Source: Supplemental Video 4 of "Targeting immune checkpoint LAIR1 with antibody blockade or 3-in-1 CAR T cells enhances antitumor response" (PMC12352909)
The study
The authors study LAIR1, a collagen-binding receptor found mainly on M2-like macrophages, and test what blocking it does in glioblastoma and other tumour models, with and without CAR T cells.

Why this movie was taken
It is one of four live recordings of a 3D co-culture of human cells. M2-like macrophages are green, T cells red, and CD70+ U87 glioblastoma cells, grown as tumour spheres, blue-white; they were mixed at 5:1:2.5 (macrophages : T cells : tumour cells). Macrophages and T cells came from the same donor's blood. Videos 3 and 4 use non-antigen-specific (NAS) T cells instead of CAR T cells. Cultures received IgG or anti-LAIR1 antibody daily (5 µg/ml); from the listing order this one is probably anti-LAIR1, but the available legend does not confirm it. Single panel; printed clock 0 to 107 h, 108 frames, so about 1 h apart. Scale bar 100 µm.

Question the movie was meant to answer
How do T cells without tumour specificity, macrophages and tumour cells move, contact one another and change in number over time, and what happens to the tumour mass under this treatment?

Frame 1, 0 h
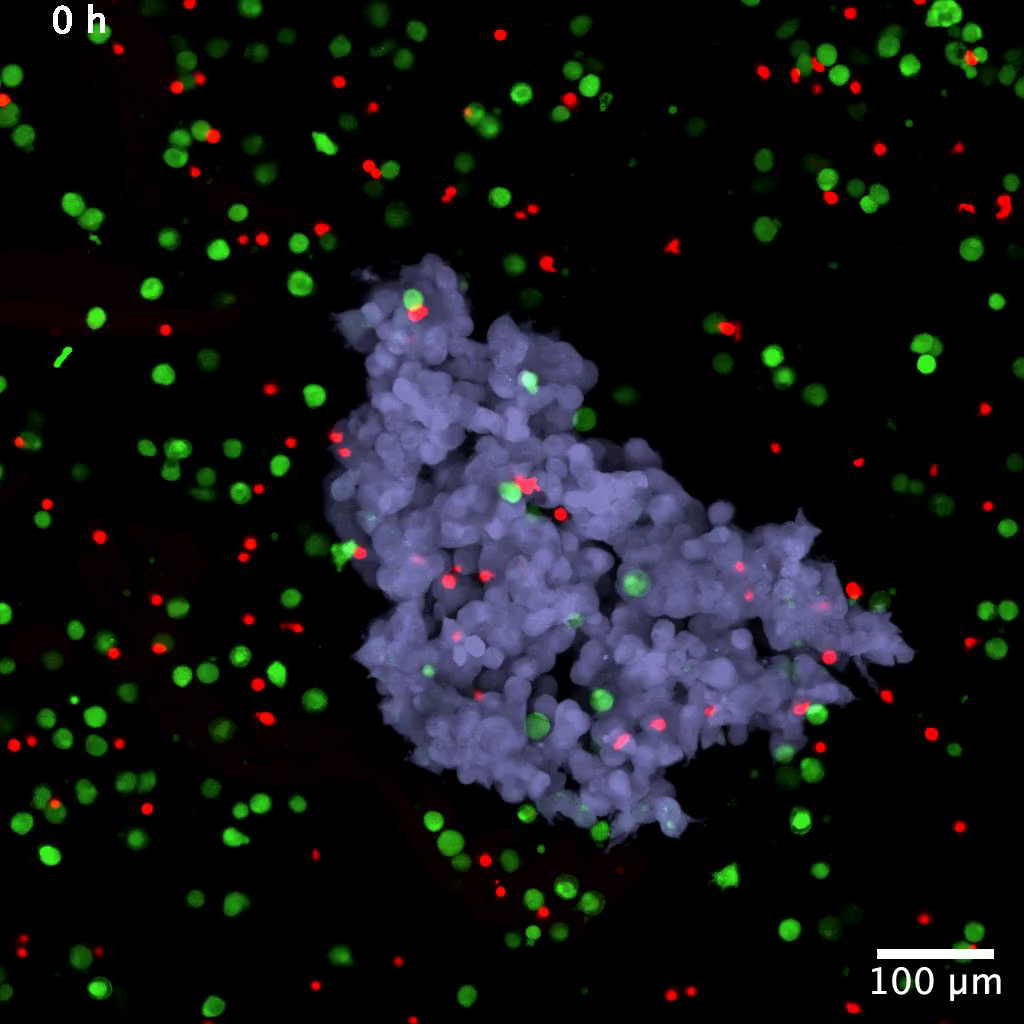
The tumour cells, the macrophages and the T cells have been mixed but have barely begun to organise. The U87 glioblastoma cells hold together as one loose, lobed mass about half a millimetre across, with gaps between lobes and a few pointed protrusions at its rim. Most macrophages are still round and scattered through the surrounding space, as expected of recently suspended cells that have not yet spread; only a few are angular. The smaller T cells are dispersed among them, mostly compact, with a few elongated or irregular ones that may already be crawling. Some immune cells overlie the tumour or sit in its gaps, including a few macrophage–T cell pairs, but one projected view cannot separate infiltration from cells lying above or below, or show whether contact is functional.

In other work, M2-like macrophages support tumours and restrain T cells, and LAIR1, when bound by collagen, sends inhibitory signals through its cytoplasmic ITIMs. Antibody blockade, probably the treatment here, could release that brake. Because these T cells lack a CD70-directed CAR, the test is what macrophages and bystander T cells can do without engineered recognition, although donor T cells might still respond weakly to foreign HLA on U87. The tumour mass looks largely intact, giving the baseline for growth or loss.

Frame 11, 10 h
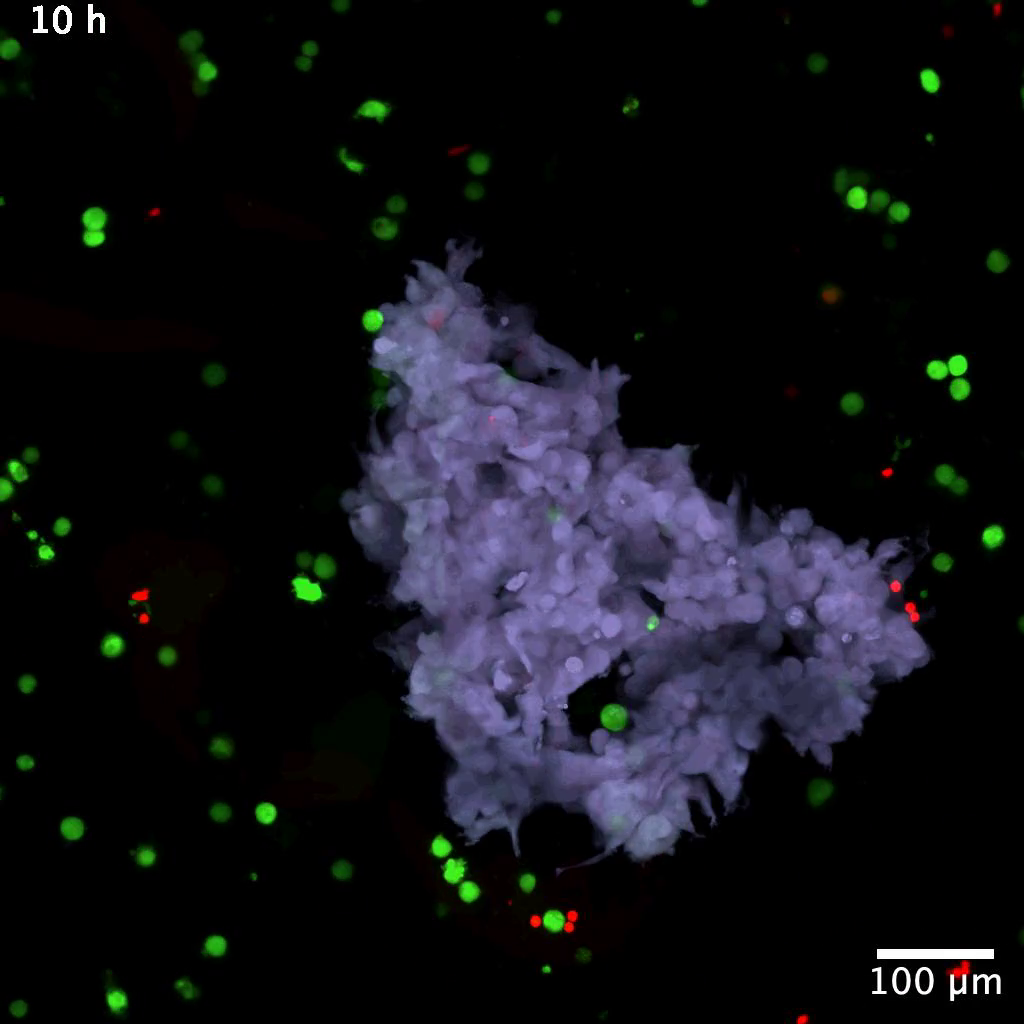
The tumour cells stay cohesive and actively remodel their mass while the immune cells around them thin out. At 10 h the mass covers a similar area, but its rim bristles with tapered protrusions, its lower edge has opened into a notch spanned by thin processes, and many cells look more angular, as adhesive glioma cells probably do when gripping matrix and neighbours. A few small, rounded tumour fragments by the central gap could be isolated deaths or shed blebs; there is no broad killing.

Macrophages and T cells both drop sharply within 2 h, too abruptly and with too little debris for death alone, so many probably moved or were displaced out of the imaged volume. T cells then keep declining, including over the tumour, suggesting poor retention without a CAR, though death or departure would look alike. The remaining macrophages stay mostly round and several barely move. Below the tumour, T cells gather around one macrophage from about 5 h and three still flank it, showing lasting proximity but not proving signalling.

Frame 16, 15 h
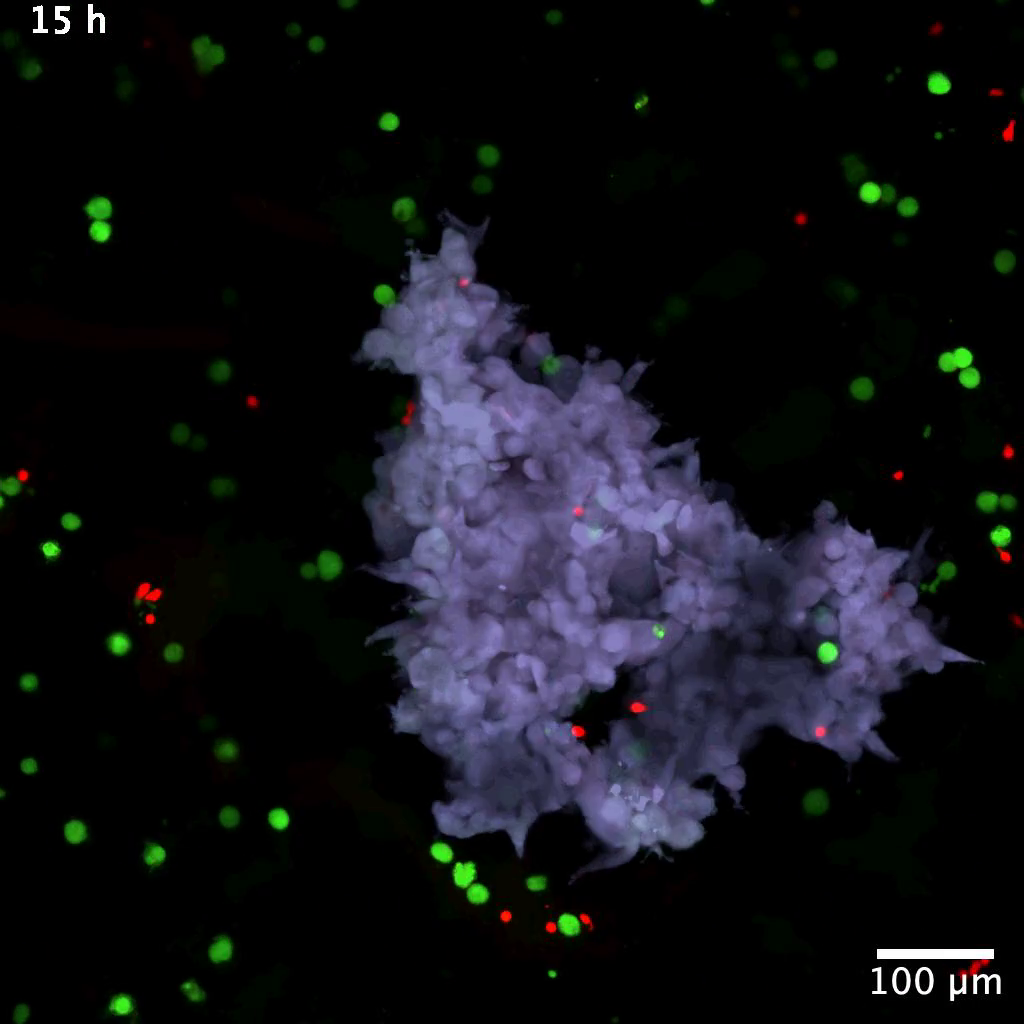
The tumour cells keep reshaping a cohesive mass without clear net loss. The outer tip of the right-hand lobe draws out into a pointed protrusion from about 12 h, probably actin-driven spreading. Bright, rounded tumour fragments accumulate on the lower lobe from about 13 h, suggesting local blebbing or death, though no T cell is consistently attached there.

T cells are more numerous in view again, over the tumour and around it. This weakens my earlier reading of steady decline and poor retention: some had probably moved out of the imaged volume and returned. Two occupy the central gap at 15 h, but hourly sampling cannot show their route. Below the tumour, the T cells around the macrophage have loosened, so that association is dynamic.

The gap macrophage carries tumour-labelled material at 12–14 h, then disappears from the gap by 15 h. It may have engulfed debris, but overlap in projection could look the same. Most other macrophages remain round and nearly stationary.

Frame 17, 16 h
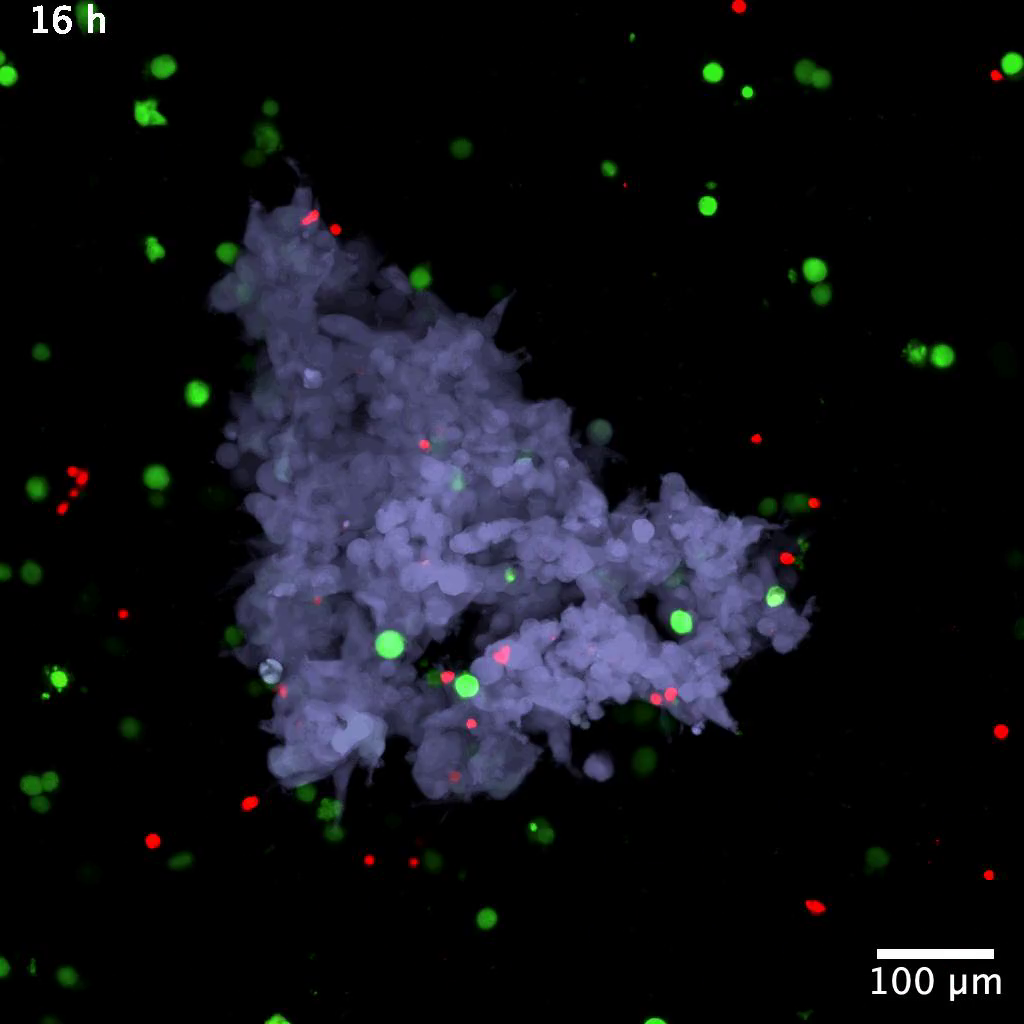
The loose immune cells are reshuffled around a tumour mass that holds together, most simply because the cultures were handled, perhaps for the daily antibody dose. All four recordings of this experiment jump in this same hour. In the other three, tumour and macrophages shift together, as simple re-framing would do. Here the tumour shifts by about 135 µm and shows different cells in focus, but the surrounding macrophages do not follow it. Part of the tumour's shift may be re-framing; the lost spacing is real. Round macrophages are unlikely to have crawled so far in concert, so most were probably weakly attached and carried by fluid.

The tumour's right-hand tip loses its long spike and the left rim looks smoother, which could reflect retraction or the new focal level. The bright fragments on the lower lobe are no longer visible, probably dislodged or out of focus; rapid engulfment is less likely.

More T cells and bright macrophages now overlie the tumour, with one pair touching in projection at the central gap. This new proximity is not evidence of homing, and my earlier explanation that T cells had moved away and returned may likewise reflect passive displacement.

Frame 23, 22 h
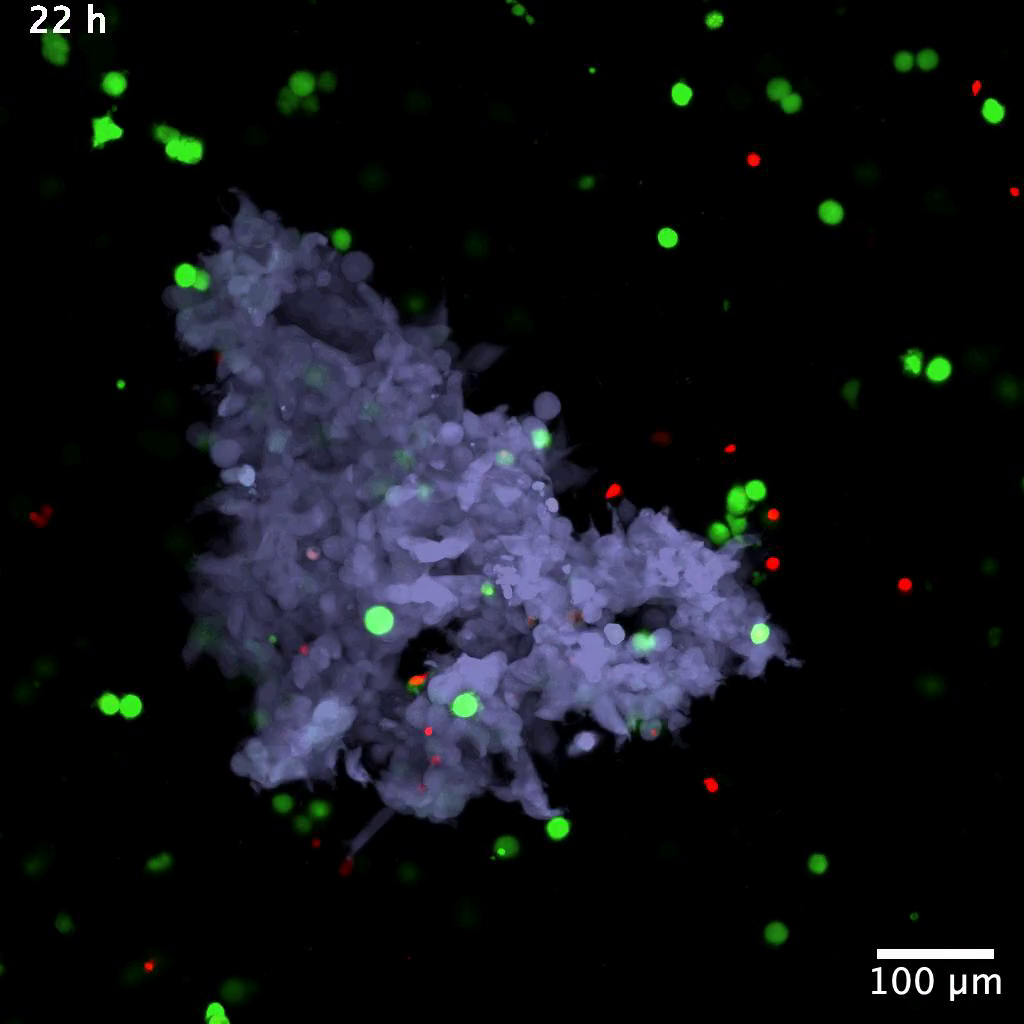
The tumour cells settle after the disturbance and tighten their mass, with slight local shedding but no net loss. Cells on either side of the cleft to the right of the central gap spread and bridge much of it, while the rim grows new tapered protrusions, probably through actin-driven spreading and cell-cell adhesion. Rounded tumour cells loosen from the lower rim by 19–20 h and one lies free at 21–22 h. Bright, granular tumour fragments appear right of the central gap at 22 h, which suggests a local death with no T cell attached.

Round macrophages gather into a cluster of four or five beside the right-hand tip from about 19 h. They could be adhering to each other, crawling or coming into focus; proximity to the tumour does not show attack. The macrophage in the right-hand gap extends a short projection at 18 h, then dims under tumour signal as that space fills, perhaps becoming buried or loaded with tumour material.

Two T cells linger in the central gap for hours, and one overlaps a dim macrophage at 17–18 h and again at 22 h. The pair touching at 16 h had separated by 17 h, so that contact was brief. T cells elsewhere become somewhat sparser, through departure or death.

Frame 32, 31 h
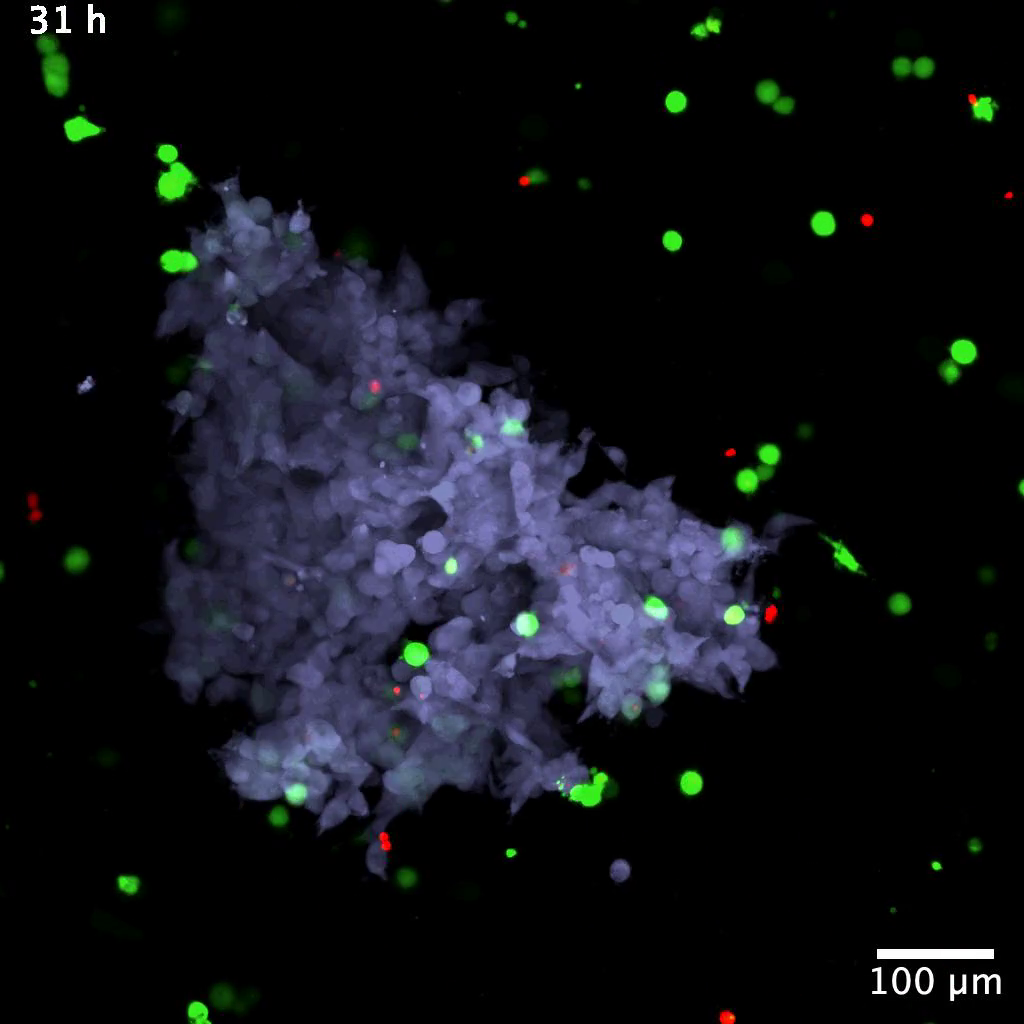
Some macrophages now become mobile and change shape, while the tumour cells keep spreading, raising their projected area by about a tenth since 22 h. From the cluster beside the right-hand tip, one macrophage puts out a thin process at 25 h, is strongly elongated by 26 h, and remains a ragged spindle just outside the tumour, as a polarised, crawling cell would. Most others stay round.

At the lower rim, macrophages gather by 30 h and form an irregular clump against a tumour protrusion at 31 h, with labelled specks beside it. This could be early engulfment or nibbling, but could also be macrophage fragmentation. A tumour cell separates from the rim nearby at 28 h, is pear-shaped and free at 29 h and round by 30 h, so cells are leaving the mass here; its viability is unclear.

Small tumour fragments lie in the closing space right of centre at 25–27 h, marking another local death. Tumour cells close the right-hand gap by about 28 h, yet its macrophage remains visible, favouring overlap or enclosure over loss. T cells stay sparse. One remains beside an upper-right macrophage that turns irregular, a prolonged association without visible tumour killing.

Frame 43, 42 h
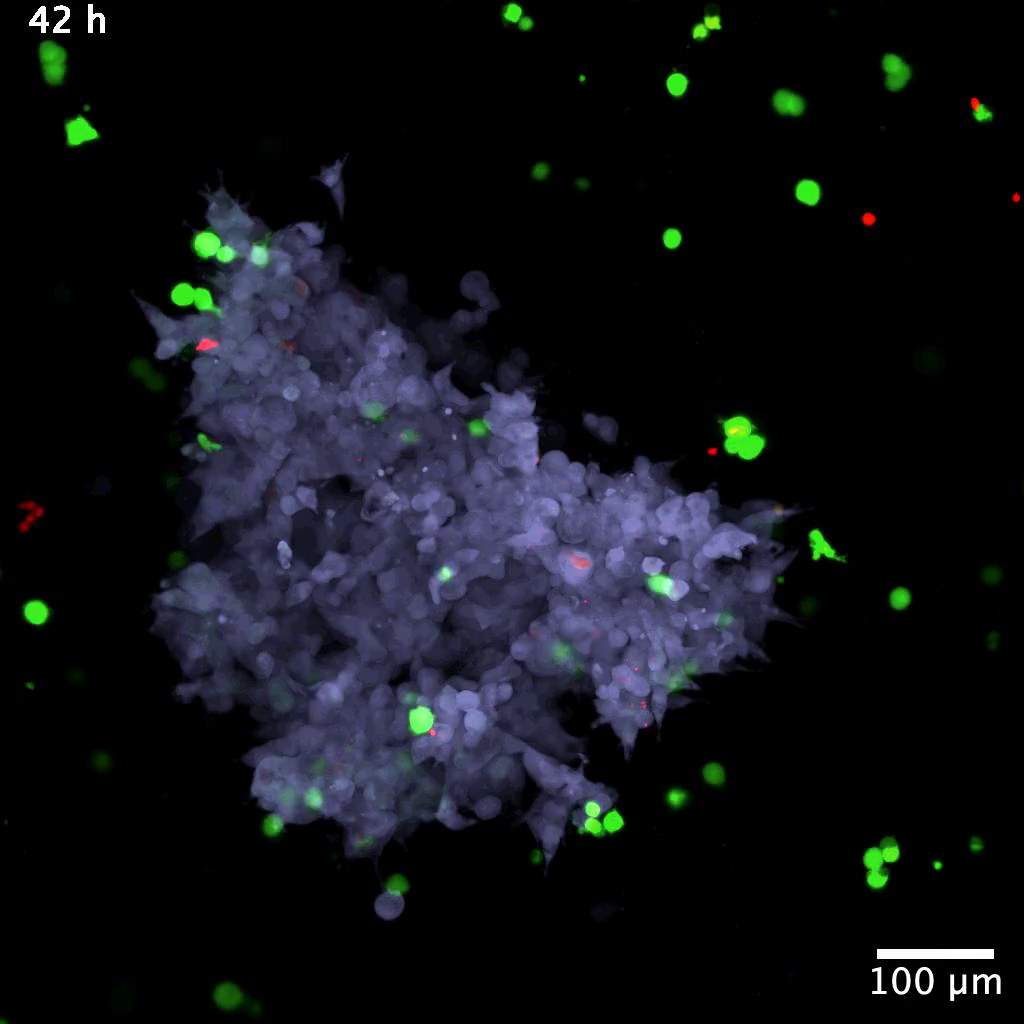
The tumour cells close the openings in their mass and push outward, with no sign of net loss. The central gap and most of the right-hand space are covered by 42 h, and the right lobe bristles with tapered protrusions. At the lower rim one cell draws out from 36 h and rounds up by 39 h, still tied to the mass by a thin thread and touching a macrophage.

At the upper-left rim a macrophage extends a process onto a tumour cell at 36 h and lies over the mass by 38 h, which favours crawling. The lower-rim clump resolves into separate round macrophages, weakening my fragmentation reading. The ragged spindle barely travels.

A macrophage on the right lobe caps a rounded tumour body from about 35 h, and at 41 h granular tumour debris surrounds it and is gone by 42 h. A tumour cell probably died there; engulfment is possible but unproven.

A small T cell or remnant stays beside the lower-lobe macrophage throughout. Compact T-cell-labelled spots appear within macrophages beside the upper-right rim from 41–42 h, consistent with uptake. T-cell-labelled specks also appear across the right lobe, suggesting fragments or vesicles.

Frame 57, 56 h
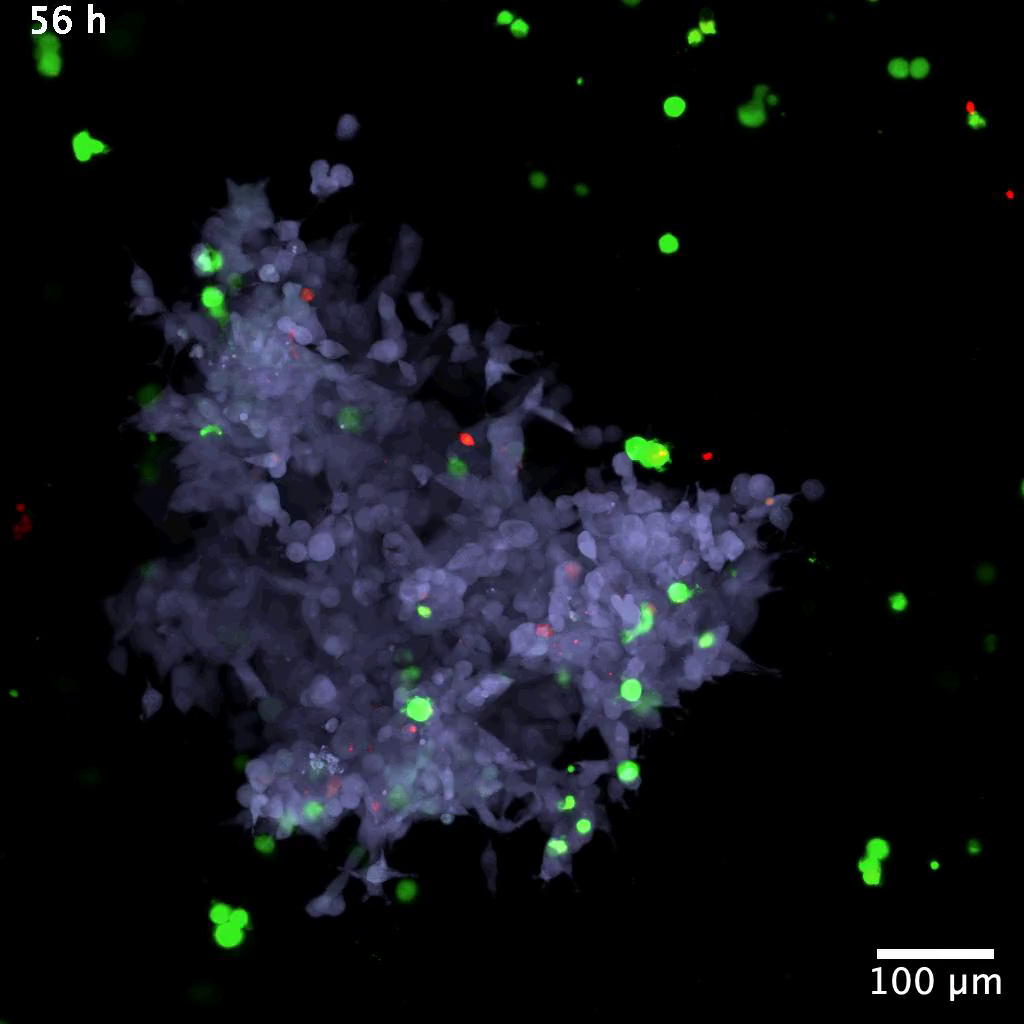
The tumour cells loosen along the upper-right flank, with no net loss. Cells there lengthen from about 51 h and gaps reopen between them, though many stay linked by thin processes; the left lobe pushes outward. Weaker cell-cell adhesion and actin-driven crawling probably drive this. Below the lower rim, the cell that rounded up earlier stays round, about 28 µm across, until 49 h. A doublet takes its place at 50 h, most simply a division. By 51–54 h that doublet is gone and cells of spread, star-like shape lie nearer the rim, probably its daughters, so the detached cell was likely viable.

Macrophages accumulate over the right lobe. The ragged one stretches to the rim at 50–51 h, overlies the tumour by 54 h and rounds up farther in by 56 h, as a crawling cell would. The macrophage capping a tumour body becomes a curved cell beside it, favouring contact over completed engulfment. Projection cannot establish infiltration depth.

A T cell lies near the dim macrophage by the upper notch at 49 h, but the only one nearby is almost 100 µm off at 50 h. One is back beside the macrophage from 52 to 56 h, so contact there is intermittent. Granular tumour debris on the lower lobe at 56 h suggests a local death, without an attached T cell.

